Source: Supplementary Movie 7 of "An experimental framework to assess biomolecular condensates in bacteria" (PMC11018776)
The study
The authors express fluorescently tagged proteins in living E. coli and use several imaging assays to test the material nature of the bright spots (foci) they form.

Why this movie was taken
It tests changing protein concentration through cell growth without division. E. coli MG1665 expressed an mCherry fusion from an IPTG-inducible plasmid (1 mM, 2 h); inducer was then washed out, and cells were placed on agarose pads with glucose and 10 µg/ml cephalexin, which blocks division. Rows, top to bottom: cI_Agg (truncated, mutated lambda cI repressor, a known aggregator control); McdB (carboxysome-positioning protein of Synechococcus elongatus, the protein of interest); PopTag_SL and PopTag_LL (condensate-forming controls with a short 6- or long 78-amino-acid linker). Columns: phase contrast (gray), mCherry (shown green), merge (phase in blue). One frame every 15 min; printed clock 00:00 to 15:00 (h:min). The authors quantified only the first 7.25 h. Stated scale bar 2 µm.

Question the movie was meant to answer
What happens to the foci of each protein over time in cells that cannot divide and no longer receive inducer, and does this differ between the four proteins?

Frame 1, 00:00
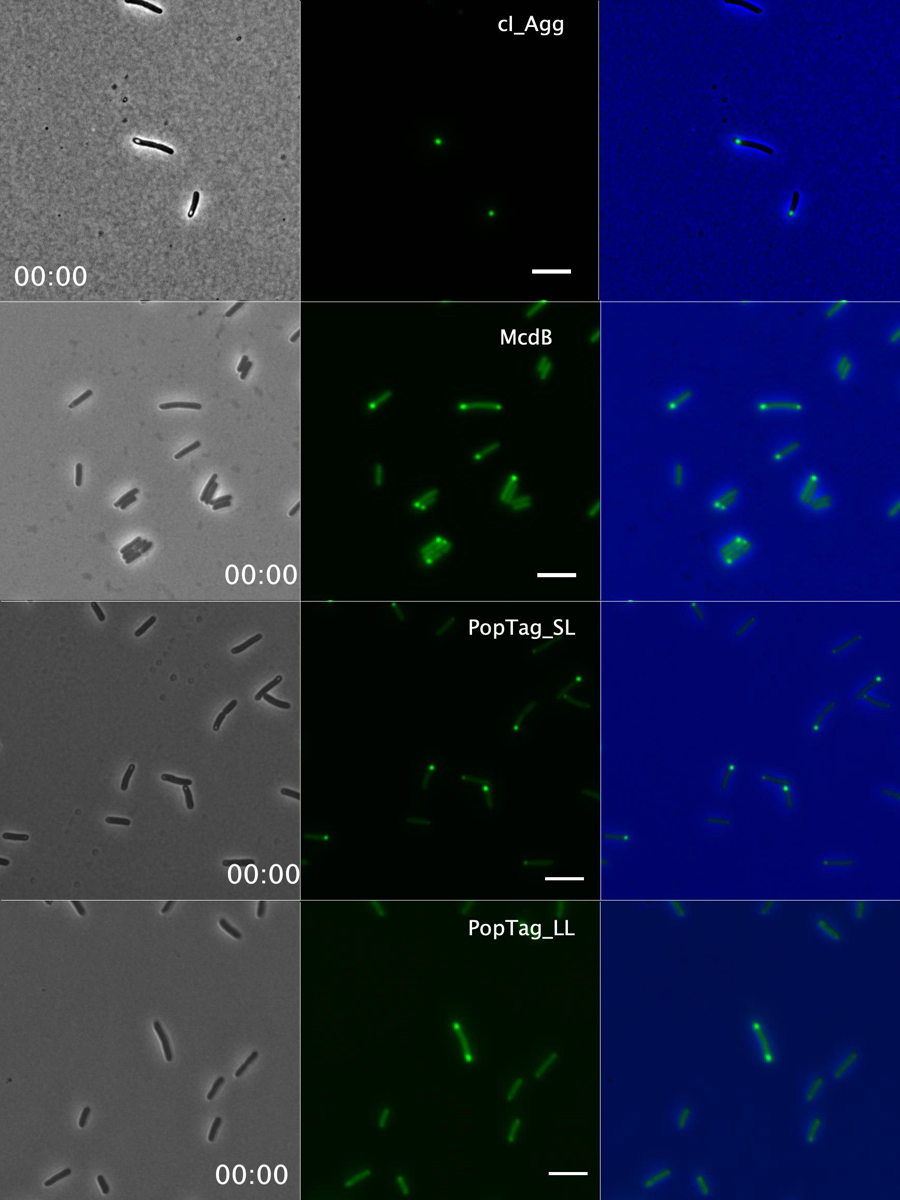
These E. coli cells carry a preloaded stock of mCherry fusion. With IPTG washed out, synthesis should largely cease, while cephalexin inhibits the septum-building enzyme FtsI, so cells should keep elongating without dividing. Growth should therefore dilute a fixed protein pool that no daughter cell can inherit. A condensate exchanges molecules with the surrounding cytoplasm and should dissolve once total concentration drops below saturation, whereas a stable aggregate should persist.

At the start, cells are still mostly short rods, and the four proteins already partition differently. cI_Agg is almost entirely in one compact polar focus per cell, with no visible cytoplasmic signal; the matching phase-bright spot suggests a dense, inclusion-body-like deposit. McdB forms polar foci, at both ends of one longer cell, over a clear cytoplasmic pool, as expected if dense and dilute phases coexist. PopTag_SL also makes polar foci, but its cytoplasm is faint, and some foci coincide with pale spots in phase. PopTag_LL is concentrated at both poles of one bright, long cell and diffuse in dimmer neighbours, which probably lie below saturation. The polar positions probably reflect exclusion by the nucleoid, which is not labelled here. Display scaling may differ between rows, so I compare focus with cytoplasm within each cell.

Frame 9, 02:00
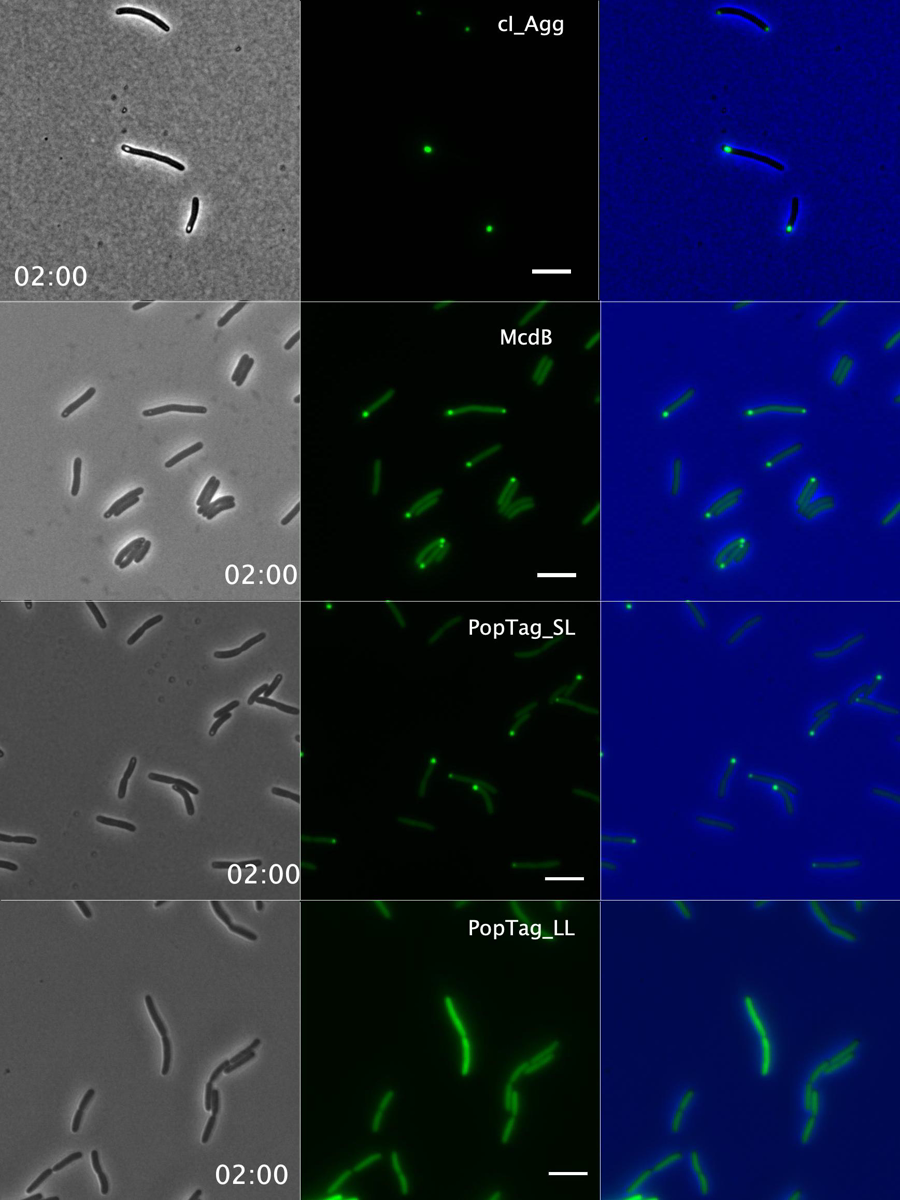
The PopTag_LL foci dissolve early: in the bright cell both polar foci weaken from 00:15, the last is still faint at 00:45, and the cytoplasm is even by about 01:15, so the protein has redistributed rather than disappeared. The cell had by then grown about 1.4-fold, but its mean signal had not fallen; its cytoplasm roughly doubled in brightness, and neighbours without foci brightened too. Dilution is therefore not visible as the cause here, although mCherry maturation, residual synthesis or display rescaling could hide it. The cell probably started just above saturation, and the move to a fresh glucose pad could have changed solubility. The long linker probably weakens cohesion, since PopTag_SL foci persist.

McdB cells reach roughly 1.5 times their length and keep most polar foci, although one weak focus in a pair of adjoining cells is gone by 02:00, as a slowly diluted condensate might be. cI_Agg foci persist and brighten, and weak polar foci now show in the uppermost cell, again through maturation, residual synthesis or rescaling.

The division block is incomplete so far: some PopTag_SL and PopTag_LL cells separate, probably finishing septa already begun, so my assumption that no daughter inherits protein was too strict.

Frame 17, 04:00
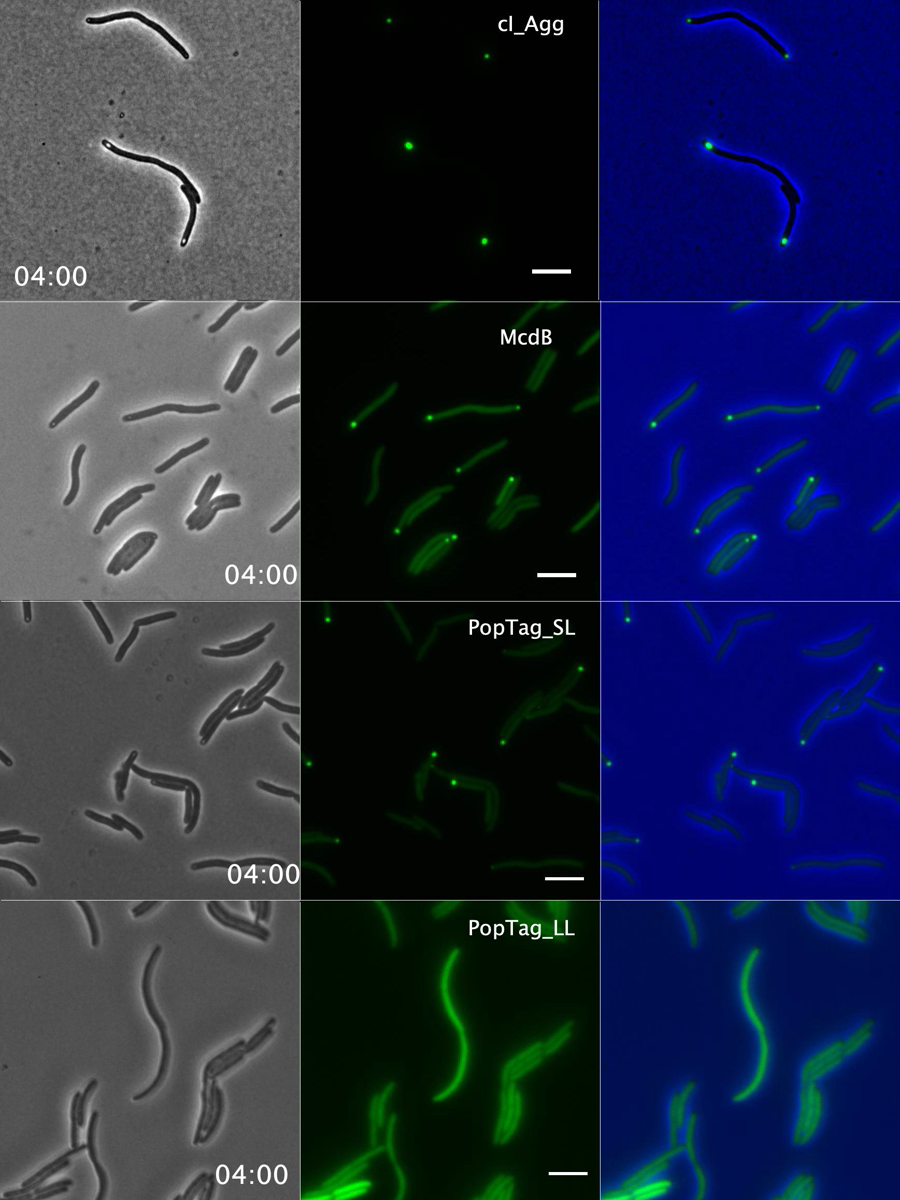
The proteins now separate by how their foci answer dilution. cI_Agg filaments nearly double in length, yet their compact foci stay at the poles and the cytoplasm remains dark, as expected for aggregates that release little protein. McdB's cytoplasm dims as cells elongate. Its foci shrink, and one in the lowest cluster is no longer visible, consistent with a dense phase slowly feeding the dilute pool, although loss of focus or bleaching could contribute. PopTag_SL keeps its strongest foci while weak ones fade with the cytoplasm, so it probably sits closer to stability than PopTag_LL.

The bright PopTag_LL cell doubles in length without foci reforming. It barely dims and its neighbours brighten, but background rises too, so rescaling, maturation or residual synthesis may mask dilution.

Its mid-cell constriction smooths out by about 03:00, probably an aborted septum. Yet some PopTag cells still separate near 04:00, so finishing old septa no longer suffices; the block is leaky. A recently divided PopTag_SL pair starts to swell beside its division site from about 03:15 and carries a distinct bulge by 04:00. Cephalexin-treated E. coli are known to bulge before they lyse (PMC7082316), so the drug is probably weakening this wall.

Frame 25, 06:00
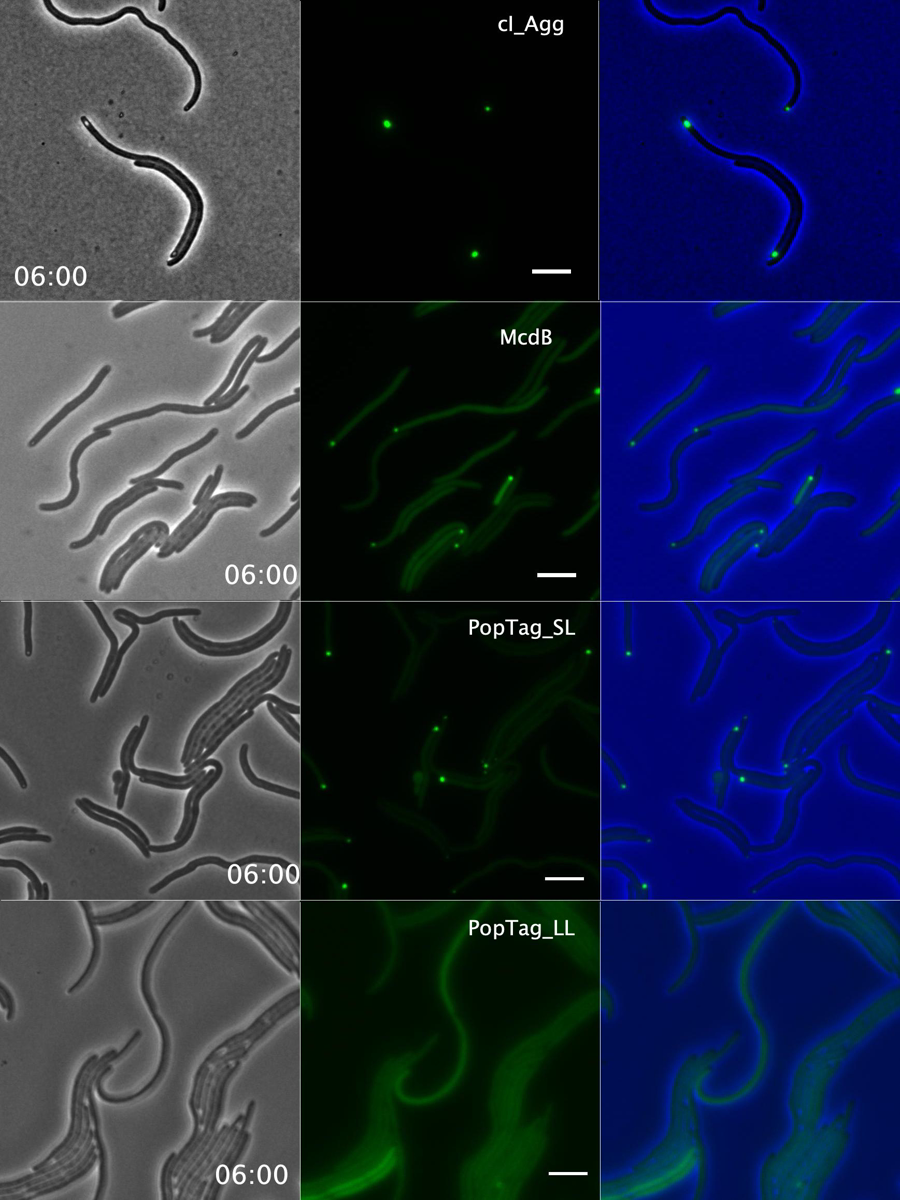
McdB foci drain in the cells that grow. In its elongating cells the cytoplasm fades, the long cell loses its weaker polar focus and a neighbour loses its only one. One cell in a cluster barely grows, yet keeps a bright cytoplasm and a strong focus, a natural control. Bleaching would affect both alike, so this favours dilution draining the dense phase, though higher starting expression could also contribute.

PopTag_LL stays free of foci as its bright filament lengthens. The filament dims mostly in two abrupt steps, at 04:45 and 06:00, that its neighbours share. Growth cannot be that sudden, so this is mainly an imaging change and a poor measure of dilution.

PopTag_SL's strong polar foci outlast a nearly dark cytoplasm, suggesting low saturation or slow release. The faint focus beside one of them from about 05:00 is not newly formed in that cell: a longer neighbour slides its own pole past, carrying a weak focus present since 00:00 that had nearly faded by 04:15. Nearby, the swollen PopTag_SL cell rounds into a sphere with an even soluble signal and stops growing.

The cI_Agg foci still in view persist as their filaments elongate, again as expected for stable aggregates.

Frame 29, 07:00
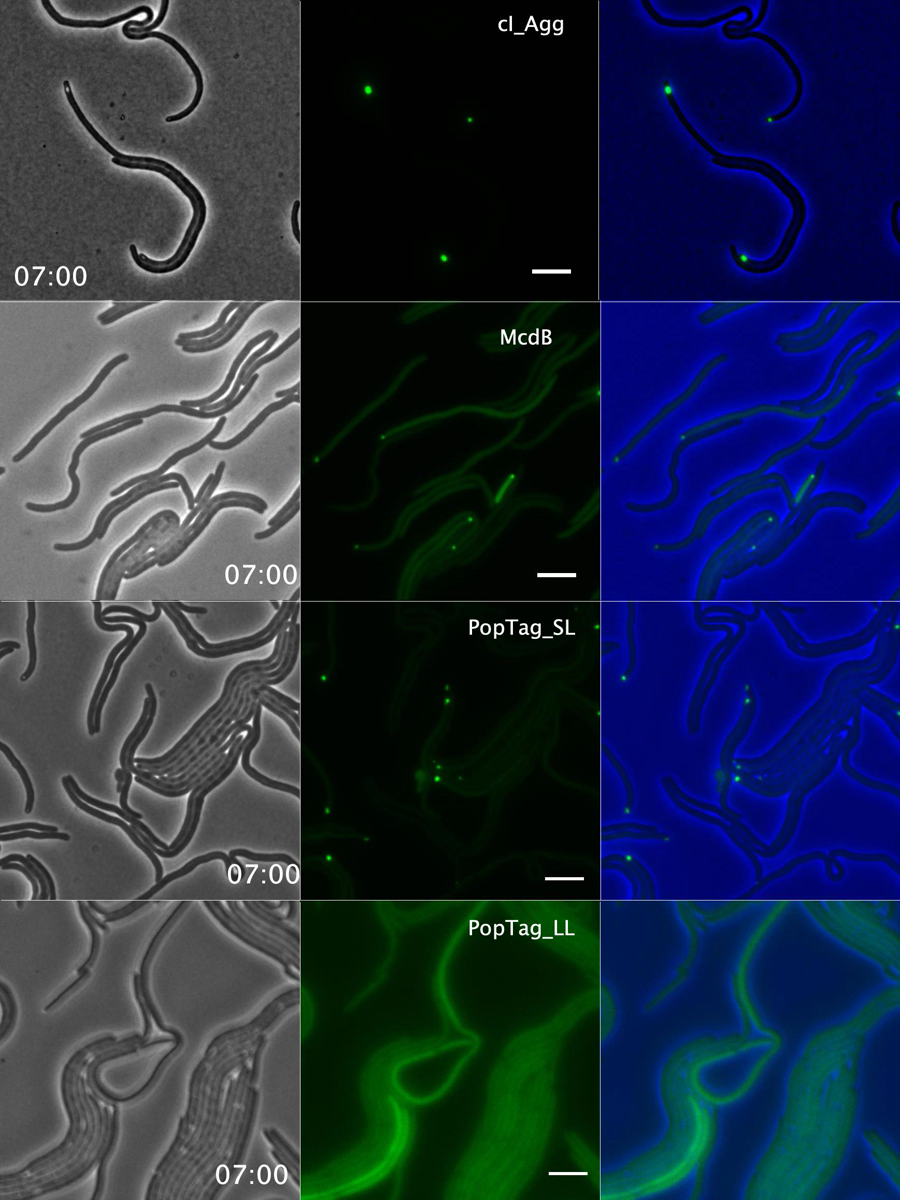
The cI_Agg and PopTag_SL foci survive another hour of filament growth, while PopTag_LL remains dissolved. In PopTag_SL, the weak focus on the pole that slid past its neighbour strengthens to about half the neighbour's brightness, although the surrounding cytoplasm is nearly dark. The two foci lie in separate cells, so they cannot be exchanging protein; the pole is probably coming into focus, though some regrowth within its own filament is possible. The foci now crowded together in the central bundle arose at least partly because elongating filaments slid a focus-bearing pole toward another cell's pole, not by nucleation alone.

McdB foci in elongating cells become smaller or fainter. The slow-growing cell also begins to lose its polar focus, while its cytoplasm grows slightly brighter. Its length barely changes, so protein seems to be leaving the focus for the cytoplasm without growth to dilute it. Dilution therefore cannot be the only cause of McdB dissolution.

The PopTag_LL filament brightens abruptly at 06:15, together with its neighbours and background, again through imaging rather than growth. Its cytoplasm remains free of foci.

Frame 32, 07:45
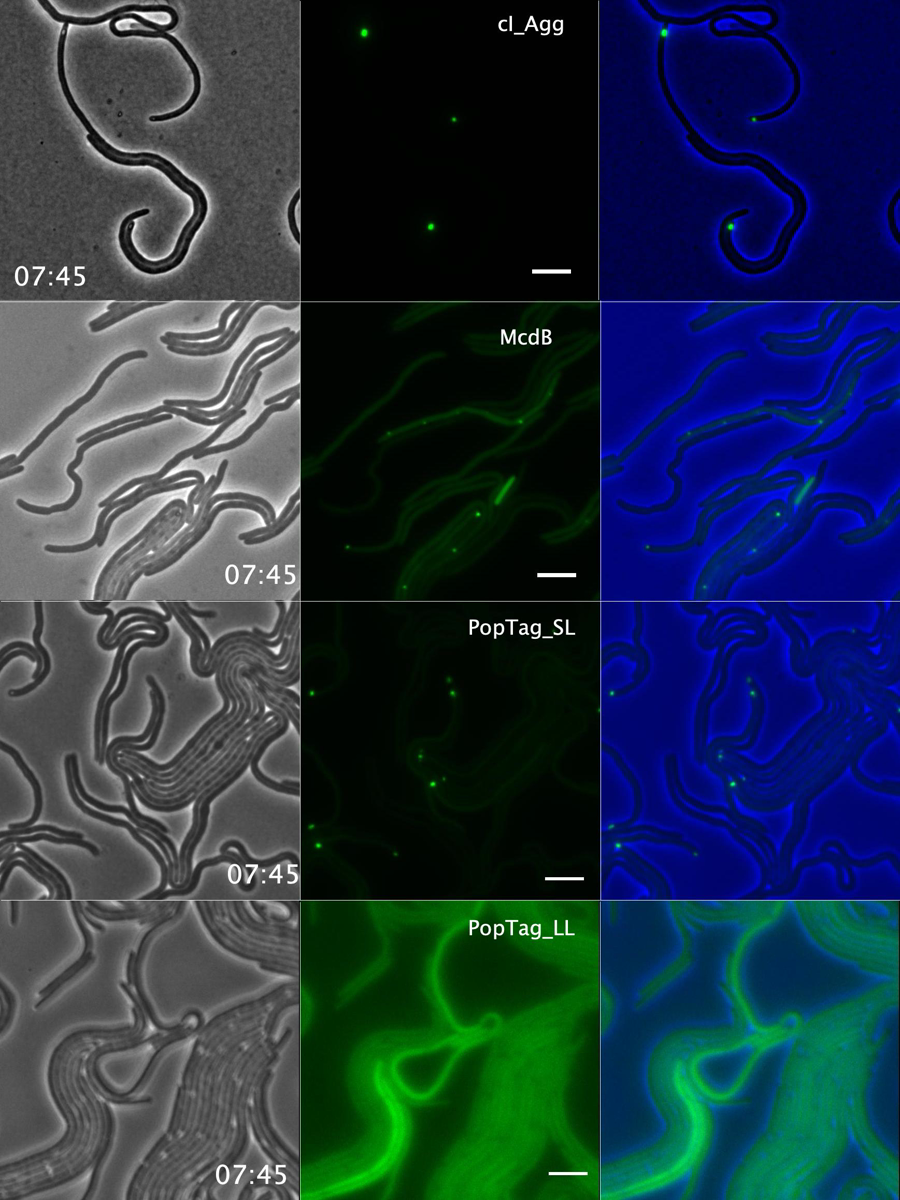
McdB now dissolves and condenses again inside one filament. The long filament loses its last polar focus by 07:15 and is evenly diffuse at 07:15 and 07:30; at 07:45 five small, sharp foci stand along it and its cytoplasm is slightly dimmer. Foci in the lower bundle stay sharp throughout, so defocus of the whole field is a poor explanation, although this filament could have tilted. The filament is still elongating, so falling concentration would not drive condensation; altered solubility is a more likely cause. Foci spaced along the cell are what nucleoid exclusion would produce, though the nucleoid is not labelled.

The slow-growing cell loses its distinct polar focus by 07:30 while its cytoplasm brightens slightly, completing a local release of protein with no visible growth.

The spherical PopTag_SL cell disappears between 07:15 and 07:30, soluble signal included, leaving only faint debris, so it has lysed. PopTag_SL foci in other cells persist, and the weaker of the polar pair stays about half as bright as its neighbour. cI_Agg foci remain compact as elongating filaments carry them along.

PopTag_LL stays dissolved; its overall brightening includes the background. Continued elongation under constraint probably buckles the bright filament, turning its sharp fold into a small loop.

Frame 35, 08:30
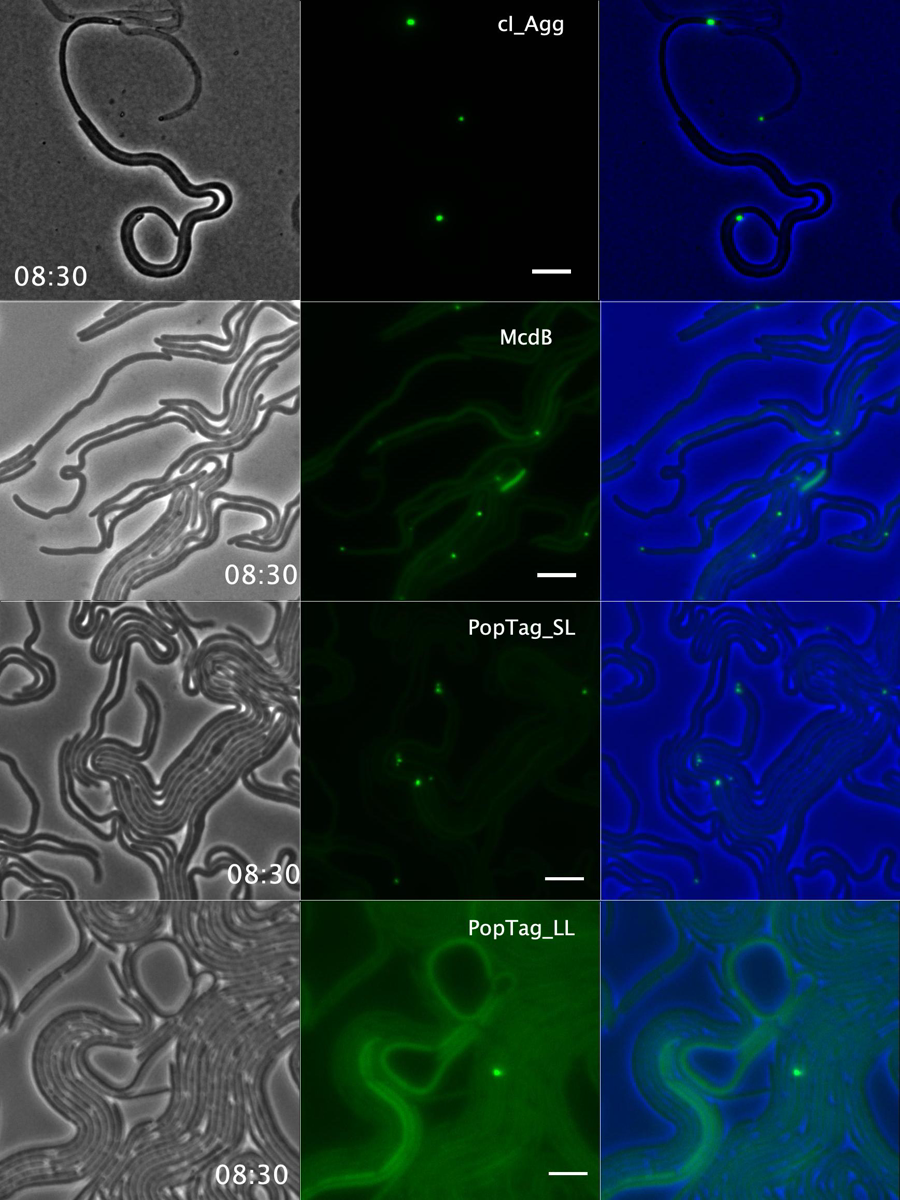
The upper cI_Agg filament loses its contents within 15 minutes: it is phase-dark at 08:00 and pale along its whole length at 08:15, as is a filament at the field's edge, so both have probably lysed. Cephalexin commonly ends filamentation this way (PMC7082316). The small aggregate at the drained filament's pole hardly dims, so its molecules are not released even when the cytoplasm goes.

PopTag_LL is no longer focus-free everywhere. A compact focus appears inside the crowded sheet at 08:00, alongside weaker spots that do not last, and it stays through 08:30. The originally bright filament remains diffuse, so the whole population has not recondensed. One cell may have crossed saturation through residual synthesis or altered physiology, or its focus may have come into view as packed filaments shifted. It stands out more at 08:30 partly because the field dims.

The McdB foci of 07:45 become fewer: the middle ones vanish by 08:00 as the one at the filament junction strengthens, which resembles coarsening, and the one near the pole then fades. Another appears beside the short cell at 08:15, and those in the lower bundle persist.

The intact pair of cI_Agg filaments, lying side by side, buckles into a hairpin and closes a loop, the PopTag_SL bundle folds into a V, and a PopTag_LL arc closes into a ring, probably because friction and neighbours resist lengthening.

